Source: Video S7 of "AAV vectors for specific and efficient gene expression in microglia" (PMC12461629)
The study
The authors build AAV vectors, with the mouse Iba1 promoter and microRNA target sequences, intended to restrict gene expression to microglia in the mouse brain, and test whether labelled cells can be used for live imaging.

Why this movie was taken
It is part of the live GFP imaging in acute motor cortex slices (250-300 µm) from C57BL/6J mice, 3-4 weeks after AAV injection. Single greyscale panel: GFP in a putative single microglia, marking cell shape, not calcium. ATP (100 µM) is bath-applied during the recording, for 1.5-4 min according to the methods; its onset is not given. Spinning-disk confocal, room temperature. Each frame should be a maximum projection of a z-stack (40-73 µm deep), about 6 s apart as calculated from the stated playback speed. Scale bar 10 µm. No clock is visible in the first or last frame. Unsure: the disconnected pieces could also fit a single-focal-plane recording (2 s per frame), such as Video S6.

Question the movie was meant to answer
How do the cell body and processes of the labelled cell behave over time, and does their shape or movement change when ATP is applied?

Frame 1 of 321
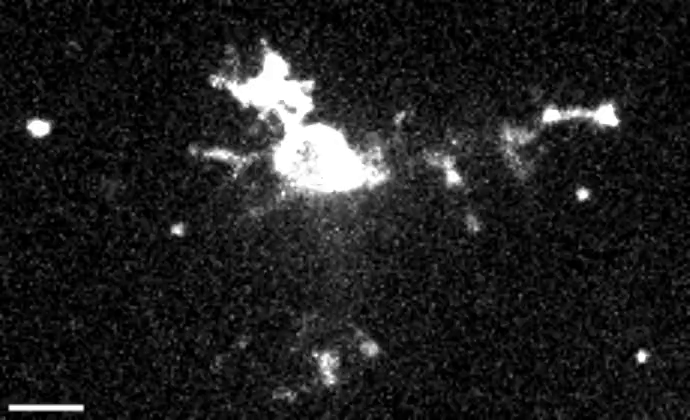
A microglial cell, the brain's resident macrophage, is being followed in a living slice of mouse motor cortex. GFP expressed from the AAV fills its cytoplasm and so reports shape, not calcium or receptor activity. In healthy cortex, microglia keep a fairly stable cell body while actin-driven processes extend and retract over minutes, sampling synapses and neighbouring cells. They sense ATP and its breakdown product ADP through purinergic receptors. In other work, P2Y12 steers processes toward a local source of nucleotide, such as an injury. Bath-applied ATP arrives from all sides, so it tests whether this cell changes its motility or form without one clear target.

At the start, the cell has a compact body, roughly 10-15 µm across, and one stout process that opens into a broad, lobed, ruffled arbor with short pointed tips. A thinner branch lies beside the body, and faint fragments lie tens of micrometres away. Those fragments could be distal stretches of its own arbor, joined by segments too thin, dim or out of focus to see, or pieces of other cells or debris. The lopsided, thickened form may reflect slicing stress, but one frame cannot show this, nor whether any process is moving. Nothing yet indicates that ATP has arrived.

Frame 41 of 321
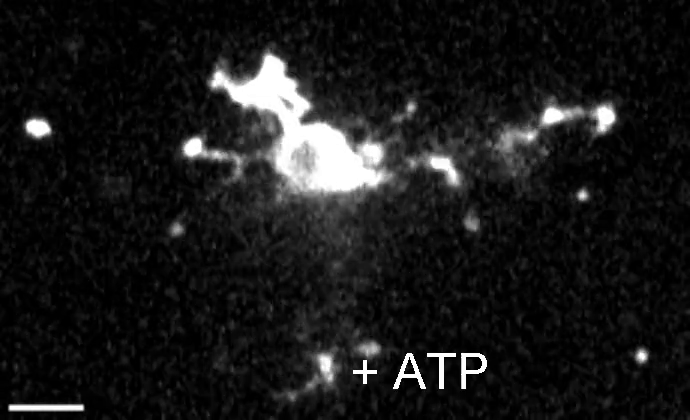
The microglial cell is remodelling its processes while its body stays put, and most of this is baseline behaviour, because the ATP label appears only at the end of the interval. The thin branch beside the body gains a rounded, bulbous tip that builds up gradually and is clear before the label. Actin rearrangement and cytoplasm flowing into the tip could produce this, as could the tip moving into better focus. Meanwhile the thick arbor loses a side lobe and some of its small projections, leaving two main prongs. One part of the cell thus retracts as another fills out, which fits ordinary surveillance.

On the opposite side, faint material now links to the distal two-knobbed segment, favouring a continuous process over debris, although lower image noise also helps reveal it. The isolated round spots stay in place. A knob beside the body is most distinct as ATP is marked, but had already begun forming, so no ATP response can be claimed yet.

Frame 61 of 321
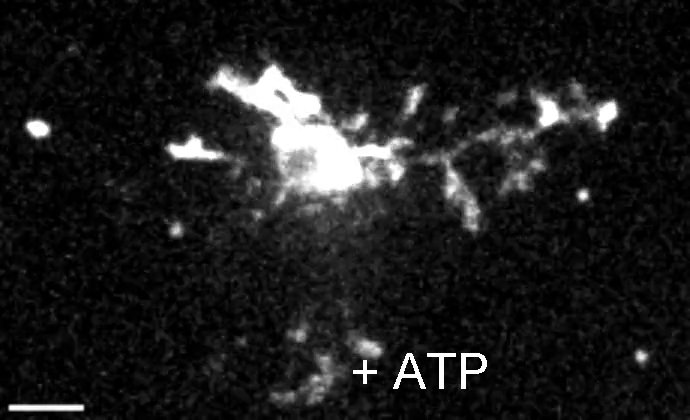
The microglial cell shifts from slow remodelling to rapid outgrowth on several sides, the first change that fits an ATP response. For about 16 frames after the label appears its form barely changes. Then, from frame 57, its outline changes about twice as fast per frame as before. By frame 61 the body margin near the earlier knob sends out finger-like protrusions, a separate upright process sharpens nearby, the inner distal knob swells, and the thin branch lengthens by about 1.5 µm and turns its rounded tip into a spiky one. The delay could be the time ATP takes to wash in and penetrate the slice.

In other work, ATP and ADP acting on P2Y12 drive process extension through Gi, and blocking all PI3K activity impairs it [PMC7769883]; this pathway probably contributes here, and growth in several directions suits a bath-wide stimulus. The thick arbor, in contrast, sits closer to the body as its neck shortens.

One spot I called isolated now joins the bent branch, so it probably belonged to this arbor. A focus shift could reveal faint branches, but the remaining spots stay unchanged, arguing against one across the whole field.

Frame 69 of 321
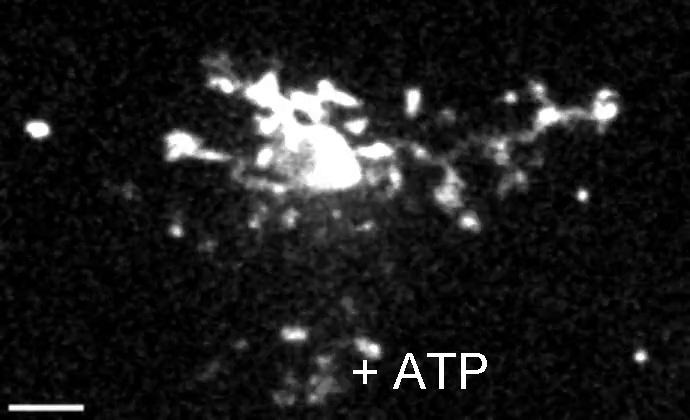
The microglial cell spreads into new territory on most sides while its existing arbor breaks into lobes and swollen tips. Its visible area rises to about a quarter above the pre-ATP level, most of the gain lying 8-15 µm from the centre of the body, so this is net outgrowth as well as rearrangement. The thick arbor splits into distinct lobes, one of which sharpens into a pointed process by frames 68-69, while the outermost prong thins and fades. The thin branch's spiky tip rounds up again and holds its small advance. Bulbous process tips are the usual form of P2Y12-dependent extension toward ATP in other work [PMC7769883].

On the opposite flank, a thin arched process now runs from the body toward the bent branch, which condenses into two knots, and the inner distal knob raises an upright projection by about frame 63. Puncta appear beneath the body by frame 68, and a bright piece appears beside the fragments farther below. These are probably tips of new processes whose shafts are too thin or deep to see, though depth shifts could reveal some. The unchanged isolated spots argue against a field-wide shift. ATP fits the timing.

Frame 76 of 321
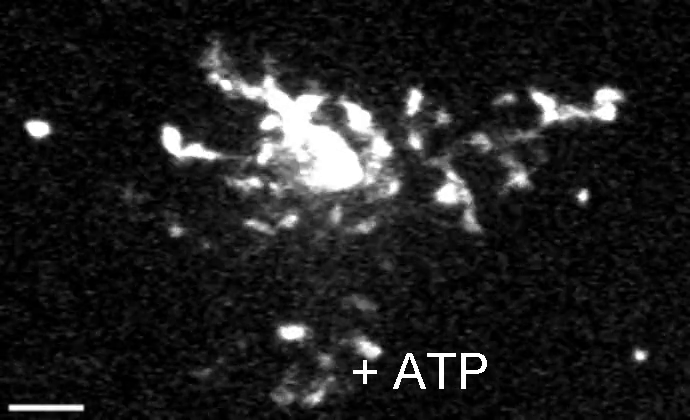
The microglial cell keeps reshaping its arbor around a stationary body, rejoining some lobes while others curl. The outermost prong, which I described as thinning and fading, reconnects to the thick arbor as a continuous beaded process by frames 73-76, so it was not lost. Cytoplasm probably refilled a narrow neck, and the gap at the arbor's base closes as lobes merge. The pointed process does not keep extending: from frame 70 it bends back toward the body, encloses a small dark space by frame 73, then thins at its arbor end. This could be a ruffle or the start of an engulfing cup, but no cargo is labelled.

The thin branch's round tip narrows into a bent, elongated one. Across the body, the bent branch's knots join into one strand while its arched link to the body weakens. Despite these mixed gains and losses the cell's visible area reaches about a third above its pre-ATP level, its highest so far, with separate small pieces ringing the body. Local turnover is therefore superimposed on net outgrowth, as ATP acting on all sides could produce. Depth shifts may contribute, although the outer isolated spots remain steady.

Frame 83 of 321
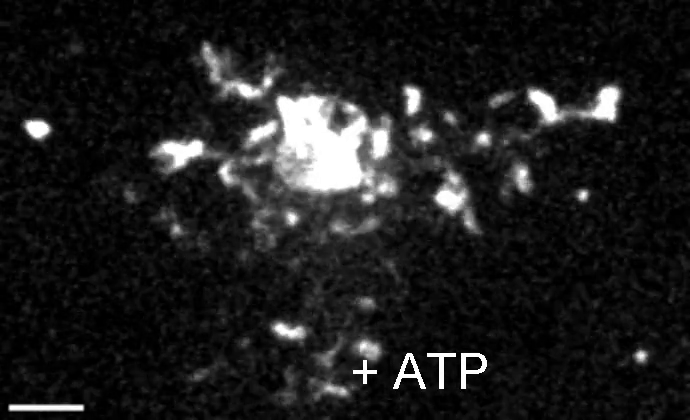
The microglial cell draws the base of its thick arbor into a broad mass around the body while the outer part loses its visible link. The neck of the outermost prong narrows by frame 79 and is broken by frame 81, so the rejoining I described was brief. The prong itself persists, so probably cytoplasm drained from the neck, leaving a bridge too thin to see, though true severing or a depth shift is possible. Nearby lobes fuse with the body, and by frames 82-83 a strand crosses the small dark space between them. That fits merging ruffles better than a simple closing cup; still, uptake cannot be judged without labelled cargo.

The thin branch straightens, then its tip swells and forks, advancing only 1-2 µm as its stalk stays slender. Actin is probably building new protrusions there. The distal segments across the body change less, so ATP, if responsible, is acting unevenly within this cell.

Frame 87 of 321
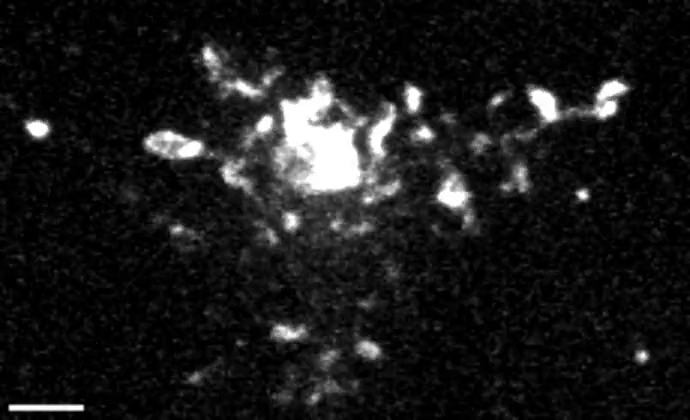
The microglial cell keeps protruding at several edges as the ATP label ends after frame 85, so any effect of ATP outlasts the label. Drug in the slice should clear gradually, and receptor signalling can persist. The label lasted 46 frames: about 4.6 min at 6 s per frame, but 1.5 min at 2 s, so the faster interval remains plausible.

The thin branch fills the gap between its forked tips, then flattens into an oval with a dim centre and bright rim by frames 86-87, advancing about 1 µm to lie some 4-5 µm beyond its pre-ATP position. Probably a thin actin-driven sheet spread between the prongs and thickened at its edge; a cup or vacuole could look similar. Beside the body, the strand crossing the dark space breaks up and the surrounding rim thins, while a new blunt lobe rises 2-3 µm from the body's edge. This reopening argues against completed engulfment and supports transient ruffling. The far distal knob also sends out a short tip, so the distal flank, which has been remodelling faster than before ATP since the first response, continues to do so.

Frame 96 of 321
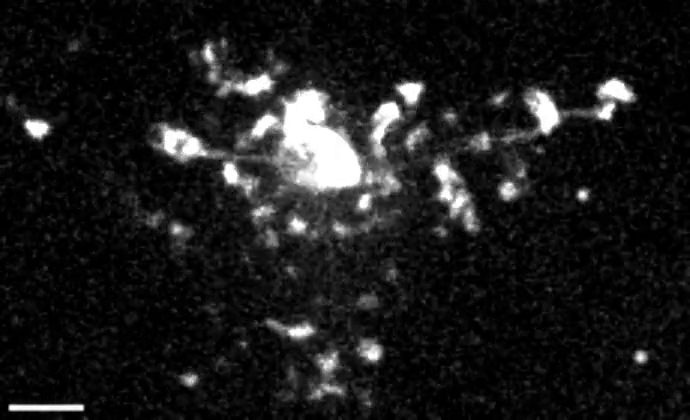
The microglial cell rounds up its centre while its outer processes persist, so after the ATP label the body smooths rather than pushing out further. The blunt lobe first leans and broadens by frames 89-90, then shortens into a rounded cap against the body by frames 95-96. The thin rim around the former dark space fades, leaving a narrow cleft, and the body's squared corner slopes off. Probably cortical actomyosin tension is pulling in short-lived ruffles; depth changes could add to this.

The thin branch tapers to a point by frames 89-90, but that tip then dims and withdraws about 1 µm while its ring-like centre persists. It gives back only part of its gain and still lies about 3 µm beyond its pre-ATP position. A fine stalk to the body becomes visible by frame 96, and the distal segments gain a clearer strand toward it. This strengthens the case that both belong to this cell, whether the links refilled with cytoplasm or came into focus. Nearby lobes condense into beads. The cell's outline still changes about twice as fast as before ATP, and its visible area holds about a quarter above that level: a plateau of outgrowth rather than a return to rest.

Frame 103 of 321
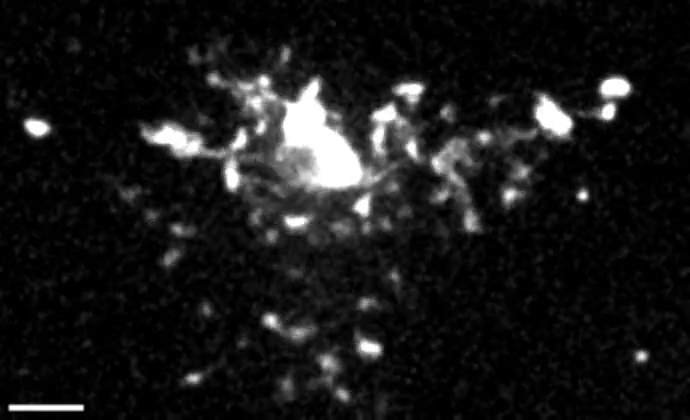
The microglial cell starts protruding from its body again, so the rounding I described was a brief pause rather than a lasting return to rest. The rounded cap merges with the body as the cleft closes by frame 98, then sharpens into a peak by frames 99-101 and a narrow spike by frame 103. Actin polymerisation probably drives this growth.

The thin branch's ring-like ending fills in or collapses by about frame 101, while its tip extends roughly 1 µm. That fits a temporary fold or sheet better than a stable vacuole. The outer prong of the thick arbor breaks into a fine mesh at frames 102-103, with strands reaching the body's shoulder, which supports my view that its lost link was not true severing. On the opposite side, a beaded process becomes a curled head with a thin tail, while the distal bent segment condenses into an oval.

This remodelling continues 18 frames after the ATP label ended and is speeding up again, to more than twice the pre-ATP rate by frames 101-103. Baseline motility alone therefore explains it poorly; lingering nucleotide, its breakdown products or continuing receptor signalling are likelier.

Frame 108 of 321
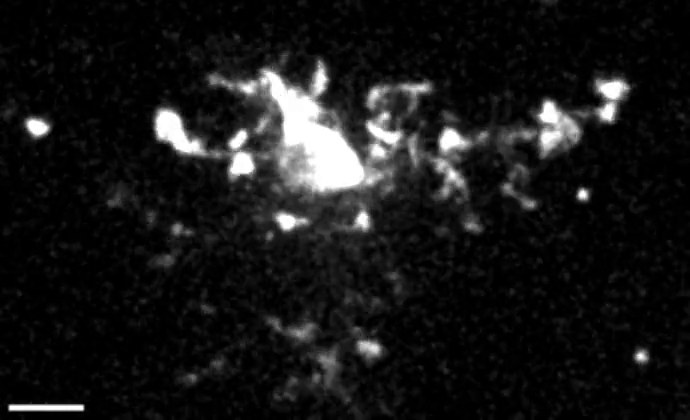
The microglial cell moves its main outgrowth from the spike to the base of the thick arbor. The spike's neck pinches by frame 105, leaving its tip as a separate sliver above the rounded shoulder. The shoulder then sends a thick arm into the meshed outer prong by frames 107-108. The arm covers roughly 4 µm in two frames, faster than microglial processes usually grow in other work, so cytoplasm probably poured into existing thin strands as the mesh coalesced. This again argues against severing.

The thin branch's tip withdraws about 2 µm and rounds into a bulb, still about 2 µm beyond its pre-ATP position. Across the body, the curled head condenses into a knob while its tail fades, and the distal oval opens into a triangular, dim-centred sheet, probably a ruffle. Fainter pieces below the body dim, perhaps by thinning or leaving focus. The three outer isolated spots hold steady, while the one nearest the thin branch has been fading slowly. The outline now changes at nearly three times its pre-ATP rate and the visible area stays about a quarter above that level, so vigorous local remodelling rides on an arbor that remains expanded.

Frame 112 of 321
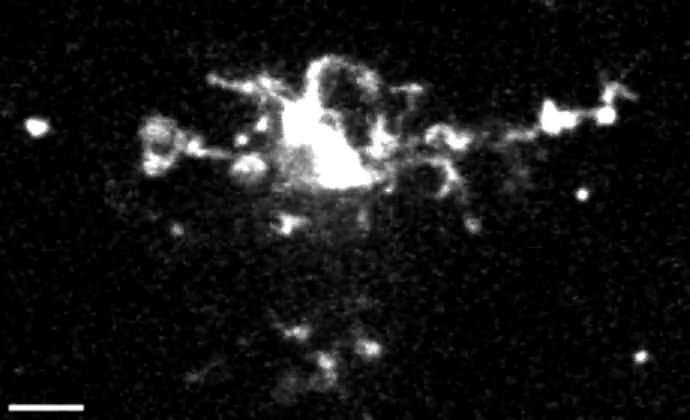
The microglial cell now spreads its protrusions into curved, hollow-looking ruffles at two sites at once. At the body's shoulder, a new prong rises beside the detached sliver by frames 109-110 and joins it as a blunt lobe by frame 111, so the spike's tip was not lost. By frame 112 that lobe opens into an arch about 8 µm wide, reaching the curled piece across the dark gap. One frame is very short for so much new growth, so a thin sheet probably spread and linked with existing membrane, or a curved edge came into view.

The thin branch's bulb curls into a C and then a dim-centred ring about 5 µm across, its edge advancing roughly 2-3 µm. Probably Rac-driven actin builds these folds; cups are possible, but no uptake is shown.

The thick arm, meanwhile, thins back to fine strands, the distal triangular sheet condenses into a knot, and the far knob sprouts fine tips. This is the cell's fastest remodelling so far, at nearly three times the pre-ATP rate. The surge began about 16 frames after the label ended, much like the delay after it began, so falling nucleotide or its breakdown products may be a second trigger. That is a guess.

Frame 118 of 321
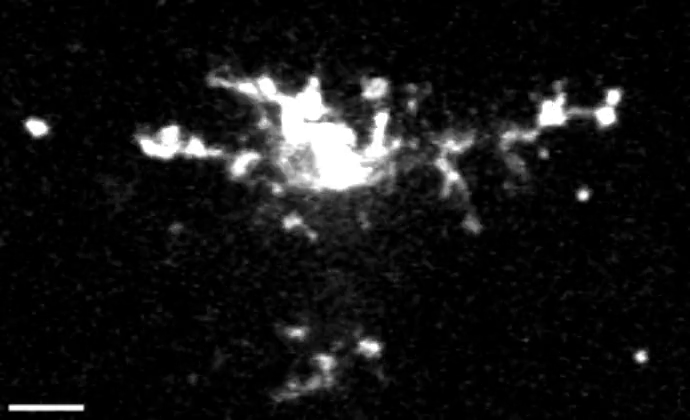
The microglial cell takes down the ruffles it has just built and draws their membrane into compact lobes. The arch at the body's shoulder breaks at its crown by frame 114; one side narrows to a short peg and the other curls into a detached knob by frame 118. The thin branch's ring opens at frame 113 and collapses into a flattened, lobed ending that keeps its ground, about 5-6 µm beyond the pre-ATP position, while the dim-centred swelling nearer the body condenses into a solid bar. Such quick dismantling favours transient actin-supported folds over completed engulfing cups.

The far distal knob sends out a filament about 10 µm long by frames 113-114, which shortens and beads into a knob by frames 117-118. Its neighbour sprouts a tip by frame 116 that also shortens. These resemble the filopodia that microglia use for fast, fine sampling in other work. The thick arm refills toward the outer prong, confirming that its thinning was temporary. Motility slows from its peak but is still about twice the pre-ATP rate 33 frames after the label, and the cell still covers about 15% more area than before ATP.

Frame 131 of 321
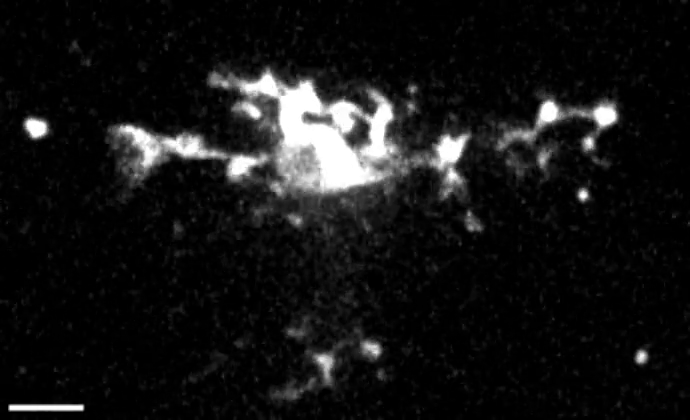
The microglial cell turns the end of its thin branch from a compact knot into a broad, thin fan. The lobed ending first draws back about 2 µm by frame 122, then bends into a hook, lengthens into an oblique blade by frames 127-129, and opens by frame 131 into a sheet roughly 7-10 µm across, about 3-4 µm beyond its frame-118 position. Its dimmer interior fits cytoplasm spread thin in an actin-driven lamella. Through repeated forward and backward steps this branch has gained roughly 8 µm since the first response, near 1 µm/min at 6 s per frame, within the range reported for processes approaching an ATP pipette in slices [PMC10929239].

At the body's shoulder, a strand briefly bridges the dark cleft by frame 125, while the peg lengthens and curls toward the detached knob, partly rebuilding the arch. The body otherwise stays put. Across it, the bent branch hooks, then condenses into a knot, and the far distal knob sends a side branch downward that beads by frame 131.

Forty-six frames after the ATP label ended, remodelling is still nearly twice as fast as before ATP, so a lingering response explains it better than baseline surveillance.

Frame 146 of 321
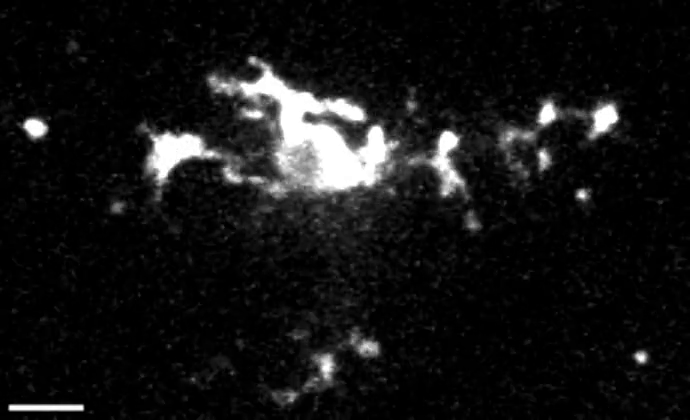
The microglial cell takes its thin branch's fan down again, giving back about half of the branch's total gain. The sheet thins by frame 133, and by frame 136 its lower edge thickens into a solid bar while the interior stays dim. The bar is drawn toward the body and merges with the stalk's swelling by frame 143, ending as a thick lobe with short pointed tips about 4-5 µm behind the fan's former edge. Probably the lamella folded and its cytoplasm flowed back as actin disassembled. A faint punctum stays behind, perhaps on a retraction fibre. The knob nearer the body spreads into fine strands by frame 146.

At the shoulder, knob and peg join into a full arch by about frame 136, which opens at its far end by frame 146. The thick arbor's prong sprouts a curled tip about 3 µm long, while the far distal knob reabsorbs its side branch.

Sixty-one frames after the ATP label ended, the outline still changes about one and a half times as fast as before ATP and the cell still covers 10-15% more area. The response is thus fading but not over.

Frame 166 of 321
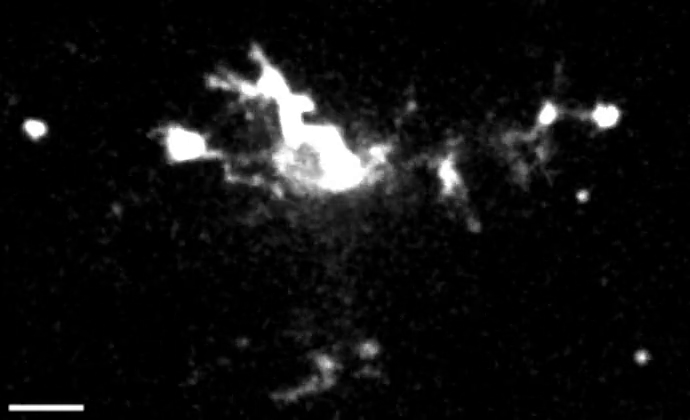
The microglial cell now withdraws more than it extends, leaving a more compact arbor around a stationary body. At the shoulder, the arch is dismantled: its peg sinks toward the body by about frame 153, and the arbor's side arm shortens steadily by 6-7 µm to a blunt stub. The thin branch first lengthens a lower tip by frame 149, forms a small ring, then forks. By frame 163 the fork has folded into a smooth bulb, its bright edge 2-3 µm behind its frame-146 position. Probably actin supporting the prongs disassembles as cortical tension gathers cytoplasm into the bulb.

Outgrowth continues locally: the arbor's curled tip straightens into a point about 2 µm farther out and persists, while a faint filament roughly 5 µm long rises near the distal knobs. The bent branch condenses and dims, through retraction or a depth shift.

Eighty-one frames after the ATP label ended, the visible area has dropped back to, or slightly below, its pre-ATP level and remodelling has slowed to near its pre-ATP rate. This fits recovery from a transient response, though a spontaneous decline cannot be excluded.

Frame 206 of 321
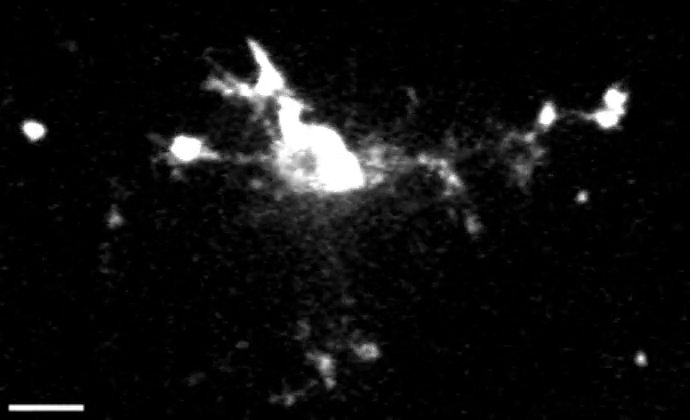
The microglial cell continues to simplify its arbor near the body while still building new protrusions farther out. The thick arbor reabsorbs its side stub into the base by frame 206, and its neck narrows as the pointed tip stays extended, probably as cytoplasm redistributes along the process. The thin branch's bulb briefly sends a strand toward the arbor around frame 173. It then flattens, forms short lower tips, and ends as a smaller, rounder knob on a straight stalk. The beaded side strand between this branch and the body breaks up by frame 186, leaving a punctum that fades: probably retraction, or thinning below detection.

On the opposite flank, a pointed projection beside the body is lost by frame 179, whereas the far distal knob sprouts a lobe by frame 193 that becomes a second knob about 3 µm away. The faint filament near these knobs has gone, so it was transient. This local turnover, 121 frames after the ATP label ended, fits continuing surveillance, though with less vigorous ruffling than before.

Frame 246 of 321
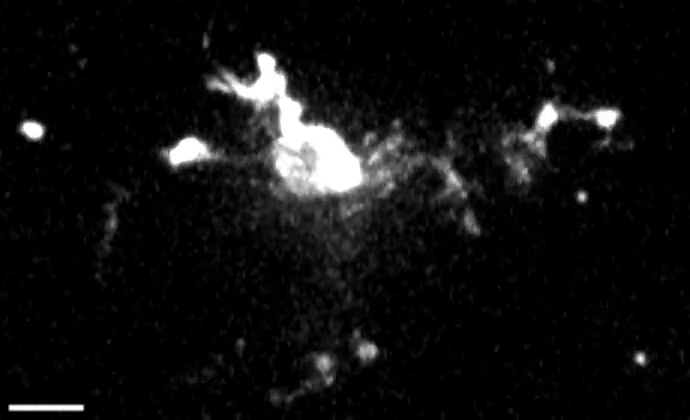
The microglial cell keeps its overall form and turns over mainly its process tips, so the vigorous ruffling has given way to quieter, local remodelling. The thick arbor's pointed tip, which I noted as staying extended, shortens by about 2 µm and becomes a blunt knob by frame 239. Its neighbouring mesh gathers into a clear two-pronged fork by about frame 233. Probably actin at the point disassembles while cytoplasm fills fewer, thicker strands.

The thin branch's round knob flattens into a wedge by frames 213-219, briefly shows a strand toward the arbor, and then elongates without real advance. Across the body, a fine filament shows by frames 213-219 and is gone by frame 233. The second distal knob merges back by frame 219; its link to the inner knob thickens, then thins again, suggesting cytoplasm passing between them.

The dim patch in the body persists, perhaps a vacuole or thinner region. By 161 frames after the ATP label ended, the cell remodels at about its pre-ATP rate and its area is steady, so surveillance explains this best, and nothing suggests that the cell is failing in the slice.

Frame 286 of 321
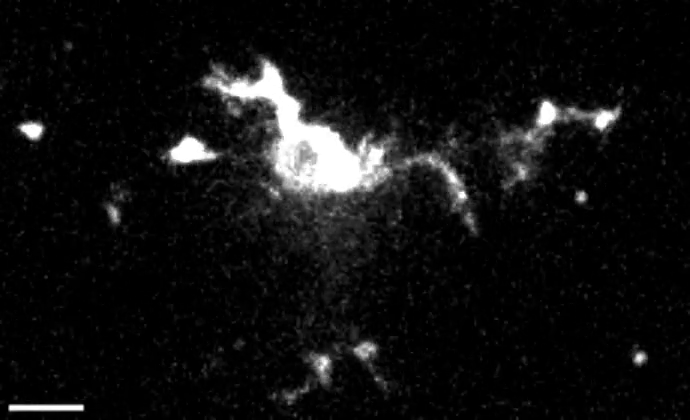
The microglial cell rebuilds a ruffle at its body margin, on the flank facing the bent branch, close to where a knob stood before ATP. Faint, lacy material there brightens into a small fold by frame 259, and by frame 273 forms an upright bar about 5 µm tall, separated from the body by a narrow gap. By frame 286 the bar has become short, finger-like projections joined to the body. Probably an actin-driven sheet thickened and then folded back.

The bent branch shows as a nearly continuous arch toward the body from frame 253 onward, strengthening the case that it belongs to this cell. Cytoplasm may have refilled it, or it may have come into focus. The thick arbor's blunt knob narrows to a point by frame 266, reversing its earlier rounding, while the thin branch's ending becomes a triangle without advancing. The dim patch in the body persists, which favours a lasting compartment over a passing fold.

Such activity 201 frames after the ATP label ended fits surveillance: the cell as a whole still remodels at about its pre-ATP rate, so one local ruffle needs no new stimulus.

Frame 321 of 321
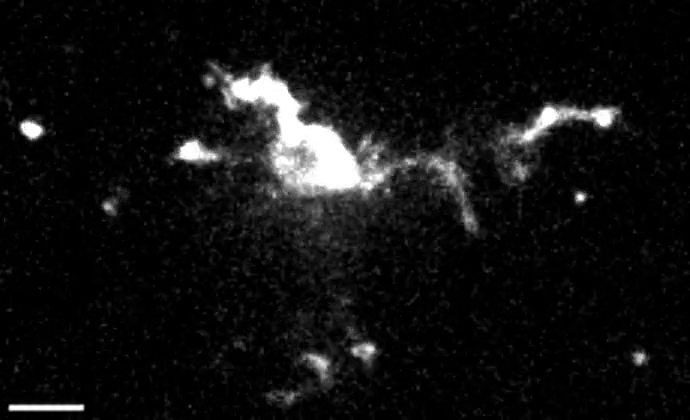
The microglial cell ends the recording still remodelling, again trading withdrawal in one part for consolidation in another. The fingers of the body-margin ruffle thin and dim from about frame 296, leaving faint strands at the end. The thin branch's triangular ending shrinks from about frame 303, bringing its tip back to where it lay just before the ATP response. The thick arbor's point blunts again while its outer fork frays, leaving a small bead beside it. Probably actin turnover and returning cytoplasm drive these losses.

On the far flank, the inner knob raises a fine filament by frames 292-309 that is gone by frame 315. The lacy material below this knob then gathers into a solid strand about 4 µm long, making the distal segment a continuous process directed toward the body. Cytoplasm filling an existing thin link explains this better than new growth.

Across the movie, the body stays put as processes turn over before and long after the ATP label. Remodelling doubled from frame 57, peaked at frames 101-111, after the label ended, and was near its pre-ATP rate by about frame 166, while the visible area rose by up to a third and fell back. This supports a transient ATP effect with net outgrowth, but without a vehicle control it cannot prove one.

